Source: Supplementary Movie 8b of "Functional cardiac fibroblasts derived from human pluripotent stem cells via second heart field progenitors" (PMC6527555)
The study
The authors differentiate human pluripotent stem cells into cardiac fibroblasts and compare them with primary human cardiac and skin fibroblasts. One test is to mix each fibroblast type with stem-cell-derived cardiomyocytes and record the electrical activity of the cell sheet.

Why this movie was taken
It shows one fibroblast type at one mixing ratio. The monolayer was plated as 50% cardiomyocytes (from the H9-cTnT-GFP human embryonic stem cell line) and 50% primary adult human ventricular cardiac fibroblasts, on a silicone sheet. It was loaded with FluoVolt, a membrane-voltage dye that brightens on depolarisation, and imaged at 37 °C. Single greyscale panel, 40 by 44 pixels; individual cells are not resolved. The methods give 10 s recordings at 200 frames per second (5 ms per frame), but many frames in this file are repeats, so its playback timing is unsure. No clock or scale is given. The display processing, and whether the sheet was paced, are not stated for this movie.

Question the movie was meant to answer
How does the voltage signal vary across this co-cultured monolayer and over time?

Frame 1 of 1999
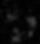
This sheet mixes two electrically different cells in equal plated numbers. The cardiomyocytes derived from H9 stem cells are excitable: sodium and calcium currents depolarise them, potassium currents repolarise them, and gap junctions pass current to neighbours so that a beat can spread as a wave. Stem-cell-derived cardiomyocytes are immature and often fire spontaneously. The adult ventricular fibroblasts fire no action potentials. In other co-cultures they separate myocytes, lengthening the current path, and, where connexins couple them, they load the myocytes electrically and pull their resting potential to less negative values, which can slow or block conduction. The recording asks whether excitation still crosses a sheet this rich in fibroblasts as one front, or breaks into local, delayed or unresponsive regions.

At this moment most of the sheet gives little FluoVolt signal, and a few separate, multicellular patches are modestly brighter. The sheet is probably largely at rest, with the patches either partly depolarised or simply richer in myocytes or dye; GFP from the cTnT reporter could also add steady signal there. A single frame cannot separate these. Patches that brighten and fade would be reporting voltage; patches that stay constant would reflect composition or staining.

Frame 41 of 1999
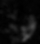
Depolarisation is spreading within separate parts of the sheet, with repolarisation behind it, so the patches in frame 1 were mainly voltage rather than fixed dye or GFP. Excitation moves down the right-hand arc: FluoVolt signal falls at the upper end of the largest patch while its lower part brightens and merges with the small patch at the arc's tail. A second small area, just inward of that tail, begins to brighten in place by about frames 9–13, before the tissue between it and the tail does. From there excitation spreads down toward the sheet's lower edge and up into the sheet, and it fuses with the tail by about frame 25. Myocytes in each part probably excite their neighbours through gap junctions.

By frame 41 the lit tissue therefore forms a hook around a small dim core, which looks like one wave turning but has an inner limb with its own starting point. That point could be a local pacemaker, or tissue reached late along a hidden path between fibroblasts. The other starting patches mostly fade, although one changes shape and shifts away from the hook, so the sheet holds several out-of-step excited areas rather than one broad front. No tissue has yet fired twice, so re-entry is not shown.

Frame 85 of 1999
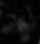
The inner limb of the hook carries its excitation up into the middle of the sheet, while the rest of the hook repolarises. Myocytes toward the middle depolarise in turn, and the right-hand arc, which had fired earlier, loses most of its FluoVolt signal. The dim core fills partly and briefly as the central tissue fires, so it was probably late-activating tissue rather than a fixed inexcitable obstacle, although blur from neighbours could contribute. By frame 85 the central patch is broader but weaker, perhaps because current is spread over more tissue, including coupled fibroblasts, or because its cells are repolarising.

The downward limb noted at frame 41 did not keep advancing: it fades in place, as expected if it has reached the edge of the excitable tissue, or been blocked. Across a dim gap, the separate patch spreads farther from the hook, peaking around frames 53–61, and then weakens. At frame 85 a bright signal appears at a far corner with no visible link to the hook, possibly a wave entering from outside the field. No full re-entrant circuit is visible yet.

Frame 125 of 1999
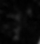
The central excitation breaks into two daughter fronts instead of crossing the sheet as one. The broad central patch narrows and dims, its side limb fades, and by frame 125 its middle has largely repolarised. One remnant merges with the neighbouring arm. The other moves the opposite way, toward a small area that begins to depolarise at about frame 112, strengthens and joins it. That area brightens before the link is clear, so slow conduction through a narrow or weakly coupled bridge is likely, though independent firing is possible. Splitting fits myocyte strands separated by fibroblasts or patchy recovery from refractoriness; voltage alone cannot distinguish these.

Across the dim gap, the separate patch changes from two weak spots to one compact, brighter one, so it remains out of step. The corner signal stays bright without advancing inward, which weakens my suggestion of an entering wave; prolonged local depolarisation or an edge-processing artefact is now more plausible. Re-entry is still not shown.

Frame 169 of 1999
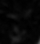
The late-activating area from frame 125 now fires strongly, then passes its excitation outward only weakly. Its FluoVolt signal climbs to a peak around frames 140–147 and fades more slowly as the depolarised region broadens. By frame 169 two faint limbs extend from it, one to either side of a dim core, and a small new spot has appeared beyond one limb. Myocytes there are probably exciting neighbours through gap junctions, but the limbs are dim, as expected if few myocytes are recruited or coupled fibroblasts drain the current. The new spot sits where the inner limb of the hook began near frame 9, so that site is either being reached from here or firing again by itself.

The remnant beside this area brightens alongside it rather than clearly ahead of it, so independent firing is more plausible than my bridge account at frame 125 implied.

The upper arm repolarises at its central end. Its outer part keeps nearly the same signal it has had since frame 41, so that part probably reflects dye or tissue composition rather than sustained depolarisation. Across the gap, the separate patch weakens and stretches inward without joining. The corner signal remains in place. Activity is still fragmented, and no circuit closes.

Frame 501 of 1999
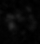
The sheet fires twice more in this interval, and its parts recover and refire after different waits. The first is the largest activation so far. The site inward of the arc's tail fires at about frame 174 and its strand spreads into the centre by frame 201; the arc fires from its upper end at about frame 189, across a dim gap, and the upper-left tissue at about frame 210. Much of the tissue that looked unresponsive is therefore excitable. These starts nearly coincide but are separate, so this is not one front.

The second activation is spread out in time. The strand restarts from the same site at about frame 339, some 165 frames after its last start, and the lower-left area refires at about frames 264 and 421, after 139 and 157. The arc returns only at about frame 425, some 220 frames after its previous activation, and the upper-left tissue after about 226. By frame 501 the arc fades, excitation from the patch above the lower-left area has drifted into the inner-left tissue, and the strand's site is faintly lit again.

Different waits in neighbouring tissue suggest that fibroblast-rich gaps, or poor coupling, separate groups of myocytes with their own pacemakers. Frequent block between them, or small local circuits, would look similar. The corner signal switches off near frame 189, on from 289 to 393, so it too recurs, and is not a permanent edge artefact.

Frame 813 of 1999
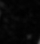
The sheet's territories drift further out of step, then happen to recover together, leaving it almost silent around frame 801. The strand starts again from its usual site near frames 513 and 680, still about 165 frames apart, and each time spreads into the centre. The lower-left area fires near frames 571 and 708. The arc fires only once, from its upper end near frame 625, between two strand beats, and the upper-left tissue once, near frame 689.

The arc's excitation moves down to its middle by frame 685 as the strand site lights across a dim gap. The strand is on time for its own rhythm, so it need not have been excited by the arc, and it still looks like the source of the central excitation. By frame 729 that excitation has reached the centre while the lower-left area and the upper-left tissue are lit too.

At frame 813 one compact area depolarises at the arc's tail, with no lit neighbour. It lies outward of the strand's usual starting site, so it is probably another focus or a breakthrough through dim, fibroblast-separated tissue. A wave circulating through the whole visible field would be hard to reconcile with this silence, though small or hidden circuits remain possible. The corner signal is on from about frames 517 to 621 and again from 729, recurring after intervals somewhat over 200 frames.

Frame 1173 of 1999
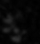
The sheet activates twice more, and the order of its parts changes, so their myocytes do not follow one preserved route. After the lull, the arc's tail leads near frame 814, the arc's upper end fires near frame 829, and the strand site and the lower-left area follow together near frame 843. These excitations merge into the broadest activation so far by about frames 873–893, and the left-hand tissue fires from about frame 909.

Next time the lower-left area fires first, near frame 994, then the tail and strand site near frame 1005. These join into a V-shaped strand by frame 1025, which spreads to the centre by frame 1049. The arc comes last, again starting as a separate spot at its upper end near frame 1047. By its next firing near frame 1136 the lower-left area leads the strand site by about 40 frames, and by frame 1173 it is already repolarising as that site begins.

The strand restarts about every 167 frames, the lower-left area about every 148, and the arc about every 215. Broad activations are probably chance alignments of these rhythms, and the lull a chance gap between them. Weakly coupled groups of myocytes with separate pacemakers explain this best; small local circuits could also set each rhythm. The corner signal is on only from about frames 969 to 1077, out of step with all three.

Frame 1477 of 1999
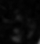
Each territory keeps its own rhythm, and the right-hand arc is simply between its beats when it looks faint at frame 1477. The arc fires from its upper end near frame 1263 and is strong at frame 1309. Its recent intervals were about 205–215 frames, so at frame 1477 it is only now due again and is just beginning to brighten. The strand, which recovers sooner, fires near frames 1188 and 1352 and fills the centre each time. The second central activation therefore falls midway through the arc's cycle, and gives no evidence that the arc failed to respond.

The tail is less regular. It lights near frames 1226 and 1424, after the strand has fired beside it, by shorter and longer delays, so it may take current from either neighbour. The lower-left area fires near frames 1289 and 1439, about 150 frames apart, with the patch above it following each time. Left-hand tissue fires from about frame 1347; its inner part lights where excitation from that patch and from the upper left meet.

The arc and the centre touch, yet differ in rate, so excitation rarely, if ever, passes between them one for one. Fibroblasts separating or loading the myocytes could block it, but no cell boundary is resolved. The corner signal is on from about frames 1205 to 1313 and again from 1429, so its overlap with the tail is probably coincidental.

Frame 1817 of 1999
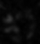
The order of activation between the arc and the strand reverses again, as expected of territories that beat independently. The arc fires on time from its upper end near frame 1483 and leads the strand site, which follows near frame 1513. By frame 1553 the arc, strand and centre are all depolarised, and the left-hand tissue and tail follow by about frame 1593. The lower-left area fires later, near frame 1608.

In the next activation the strand site leads, near frame 1679, while most of the sheet is quiet. This is the strand's usual start, inward of the compact tail area seen at frame 813. Its strand is strong by frame 1713, when the arc's upper end has just begun as a separate patch. The centre and arc are bright by frame 1753, the tail and lower-left area by frame 1777, and the left-hand tissue by frame 1817.

The lower-left area follows the strand this time, but it last fired about 148 frames earlier, its usual wait, so it is not necessarily downstream. Inner-left tissue fades near frame 1670 before the strand site starts; a return path is possible, but the strand's steady interval needs none. A pacemaker or small local circuit at that site fits better than a circuit through the sheet. The corner signal is on until about frame 1533 and again from about 1637 to 1741, so its source remains separate.

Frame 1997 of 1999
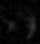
The sheet runs through one more round, again with each territory near its usual wait. At about frame 1849 the left-hand tissue is still lit and the rest is quiet when the strand's site begins faintly, just inward of the arc's tail. From there myocytes form a strand by frame 1877 and the centre fills by frame 1909, when the lower-left area starts separately, about 150 frames after its last beat. The patch above that area follows near frame 1926. The arc starts from its upper end near frame 1931, about 220 frames after its previous start there, and the tail lights with it. By frame 1997 the arc is repolarising with its tail still lit, while inner-left tissue links toward the left territory.

A faint limb reaches inward from the fading tail near frame 1833, so the tail could have helped excite the strand site here. In earlier beats, however, that site fired anywhere from almost at once to about 140 frames after the tail, so the tail does not set its rhythm. A pacemaker or a small hidden circuit at the site remains the better account.

Overall, this coculture conducts within small territories, slowly and along winding paths, but is not captured by any single rhythm. The corner signal fires from about frames 1869 to 1973, on its own slow cycle.

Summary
Stem-cell-derived cardiomyocytes generate the action potentials and probably pass them on through gap junctions. The equally abundant adult fibroblasts fire none; they can separate or load the myocytes. No cell types or junctions are resolved here.

The sheet is divided into territories that beat regularly but at different rates. The strand and centre fire 12 times, about every 167 frames, always starting at one site just inward of the arc's tail and spreading up and down from it. The lower-left area fires about every 148 frames, the right-hand arc about every 217, from its upper end, and the upper-left tissue about every 226.

Neighbouring territories therefore slide past each other. The strand leads the arc in some beats (near frames 1005 and 1679) and follows it in others (frames 843 and 1513). The broad activations near frames 229, 873 and 1753, and the lulls near frames 801 and 1857, are probably these rhythms aligning or missing each other. Separate pacemakers explain this best; small local circuits or frequent block between territories remain possible. One wave or one pacing rhythm captured 1:1 by the whole sheet does not fit.

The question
Largely answered. In space, voltage is patchy: excitation spreads within a territory, but does not pass one for one to the next. In time, each territory is regular (the strand varies by only a few frames per beat), and it is their relative timing that changes. The arc's faint signal at frame 1477 is the gap before its next beat, not a failed response.

In the paper's companion movies, a sheet with 10% of the same fibroblast and the main sheet of cardiomyocytes alone each fire as one unit, while one with 50% stem-cell-derived cardiac fibroblasts is also fragmented. This fits an effect of fibroblast load, but one sheet each, without a cell map, cannot prove cause. Absolute rate and conduction speed stay unknown; at 5 ms per frame the cycles would last about 0.74–1.13 s.

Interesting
1. Adjacent territories hold different cycle lengths across a narrow border. In a computer model of rat tissue, more than 40% coupled myofibroblasts caused very slow conduction and spontaneous activity by depolarising myocytes (PMC5081362). Here, fibroblast-rich borders could isolate foci made active in that way. Very sure of the different rates, unsure of the cause. Test: map the territories, then stain for connexin 43, troponin and vimentin, and ask whether pacing one captures its neighbours.

2. Some borders may conduct intermittently. Inner-left tissue follows the patch above the lower-left area by about 23, 41 and 64 frames (from frames 273, 434 and 587), then misses the next beat: a lengthening delay ending in block (Wenckebach-like). Drifting independent rhythms, or excitation from the upper left, could imitate this. Fairly low confidence. Test: pace the lower-left area at several rates and look for the same lengthening delays and dropped beats.

3. The corner signal recurs nine times, about every 223 frames, with an abrupt rise and a plateau near 100 frames long. That looks like action potentials in tissue at or beyond the field's edge, perhaps brightened by processing, rather than random artefact. In the cardiomyocyte-only movie, tissue outside the main sheet also keeps its own rhythm. Moderate confidence. Test: image a wider field and inspect the raw signal there.

